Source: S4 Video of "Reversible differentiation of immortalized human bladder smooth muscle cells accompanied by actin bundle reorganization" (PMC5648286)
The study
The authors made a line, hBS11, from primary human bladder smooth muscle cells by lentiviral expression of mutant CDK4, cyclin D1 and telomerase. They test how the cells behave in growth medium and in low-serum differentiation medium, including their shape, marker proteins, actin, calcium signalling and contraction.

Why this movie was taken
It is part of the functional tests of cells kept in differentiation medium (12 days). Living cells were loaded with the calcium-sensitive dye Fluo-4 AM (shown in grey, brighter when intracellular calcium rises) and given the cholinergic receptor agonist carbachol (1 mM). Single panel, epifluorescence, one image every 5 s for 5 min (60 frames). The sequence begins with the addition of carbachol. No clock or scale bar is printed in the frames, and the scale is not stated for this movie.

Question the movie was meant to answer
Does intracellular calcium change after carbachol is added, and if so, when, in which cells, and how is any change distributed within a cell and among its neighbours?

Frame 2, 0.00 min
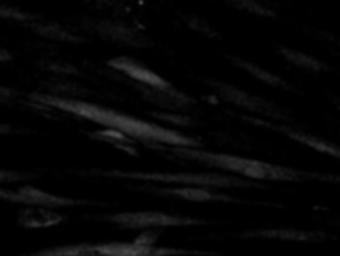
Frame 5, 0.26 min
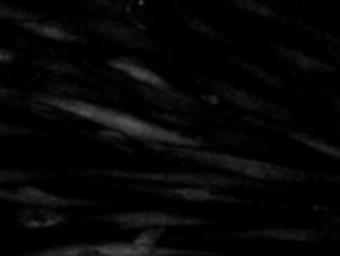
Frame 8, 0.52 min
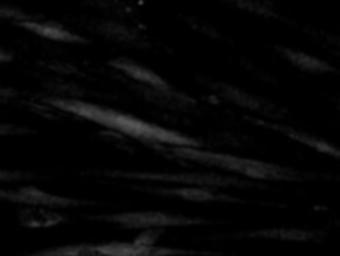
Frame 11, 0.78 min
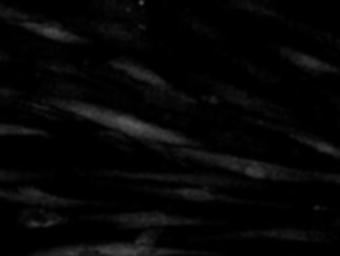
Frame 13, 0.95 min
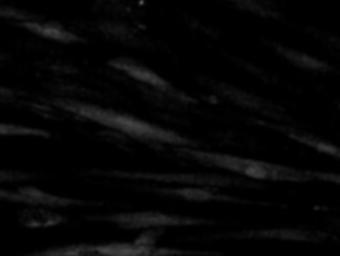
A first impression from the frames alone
Two separate release zones in one spindle take turns leading, and the rise runs in either direction. The first rise runs from the upper end down (frames 5-8). The second starts at the lower end and climbs (about frames 15-23). The third stays mostly in the upper part (frames 33-40), and the fourth runs down again (frames 56-60). The close-ups show two recurring bright patches: one in the upper third (clearest in frames 36-38 and 58) and one in the mid-lower body with a fairly abrupt upper margin (frames 5, 21-22). Reversal of wave direction with a 10-20 s transit is not explained by uniform receptor activation along the cell. One inference is two initiation sites with independent store recovery, so that whichever recovers first leads. The main rival is two cells overlapping end to end, with the abrupt margin as their border. That would turn the apparent intracellular wave into cell-to-cell timing and would be the closest thing to coupling in this movie.

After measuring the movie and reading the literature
Calcium rise switches ends in one muscle cell
In one long bladder muscle cell given carbachol, calcium rose first at the lower-right end in one of four rises and first at the upper-left end in the others, so the leading end was not fixed.

The tests that would settle this finding cannot be run: there is no membrane or nuclear label, no fast imaging and no measure of the stores. What can be tested is whether the calcium rise in the long spindle starts at different ends on different occasions. In this one cell it does, in 1 of 4 rises.

I straightened the cell and timed the half-rise near each end. The lower-right end led the second rise by about 13 s; the upper-left end led the others by about 10, 18 and 12 s. All four lags lie outside the range of a cell that rises all together. Changing zones, windows, bleaching or background left the half-rise order unchanged. The switch between the second rise and the third and fourth holds at every threshold. The first rise is weaker: its order vanishes at the 75% threshold, and it is already under way when the file begins.

Several measurements narrow the claim. The second rise has a visible front only in the lower half; the upper half rises nearly together. The third rise could not be followed as a front. No wave has a significant slope within the upper half alone. The ends do not take turns. The bright patches do not rise first, so they are not shown to be release sites; the mid-body patch is probably the nucleus.

Across 5 cells with repeated rises, the switch passes both tests only in the spindle. The top-left cell switches by the zone test but not the slope test. Three cells do not switch, including the one in S3, whose first two rises are synchronous and whose third is led from one end.

One cell is the better reading but not proven. Lags match along both long edges, correlation has no break at the patch margin, mid-body traces are not a mixture of the end traces, and the phase image shows one outline. Yet the halves resemble loosely locked oscillators, and two cells meeting end to end, or waves entering from neighbours, remain possible. Independent store recovery is untested.

The paper reports waves along the cell and says left to right. Fig 4B shows two frames only; frame 28 falls in the decay of the rise that began at the right end. This leaves coupling undecided.

In vascular muscle, several wave origins in one cell and travel in both directions are already described (PMC3567057). What remains is one bladder cell in which the leading end switched between rises: real, modest, and in need of replication.

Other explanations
(1) Two cells meeting or overlapping end to end (about 18%). For: the halves behave like loosely locked oscillators; wave 3 weakens at mid-body; the upper half shows no front in wave 2; two temporal components explain 90% of variance. Against: no break in correlation, failed two-trace mixture, no boundary in phase. Not excluded without a label.
(2) Waves entering from a neighbour at one or other end (about 12%). For: the paper stains connexin 43 at contacts and claims conduction; the crescent cell beside the spindle fires near wave 3 and is bright at frame 2. Against: cell #2 half-rises at about 20.4, after the spindle's lower end at 17.0. Only that neighbour was timed.
(3) Artefact of focus, bleaching, stray light or dye in the nucleus (about 5%). Against: drift under 0.5 px, and lags hold after bleach and background correction and with other zones. For wave 1 alone, threshold dependence leaves this open.
(4) Uneven arrival of carbachol: could shape wave 1, not a later switch (inference).

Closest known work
Nearest: PMC3567057 (opened, passages). Cultured rat aortic muscle with endothelin-1: several depletion waves arise independently in one cell and collide, some stop at the nucleus; it also cites Iino 1994 for repetitive calcium waves travelling in both directions along smooth muscle fibres. Same: several origins, both directions. Differs: vascular, store indicator. Left as new: a bladder line, carbachol, and the leading end switching between successive rises of one cell, which the passages read do not describe. Iino 1994 itself was not opened. PMC4133161 (opened, passages): airway muscle waves set by random IP3-receptor opening; origins not mapped there. PMC13506759 (opened, passages): carbachol events in mouse detrusor, timing only. PMC3967686 (opened, little text returned): no usable comparison.

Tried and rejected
Curved-ridge axis ran off the thin ends; replaced by a straight axis. Short-window cross-correlation gave unstable end lags for waves 3-4. SVD rank does not separate one cell from two. Continuous-front fit failed for wave 3. Wave 1 order fails at the 75% threshold. Top-left cell: zone test positive, slope test not, so not counted as a repeat.

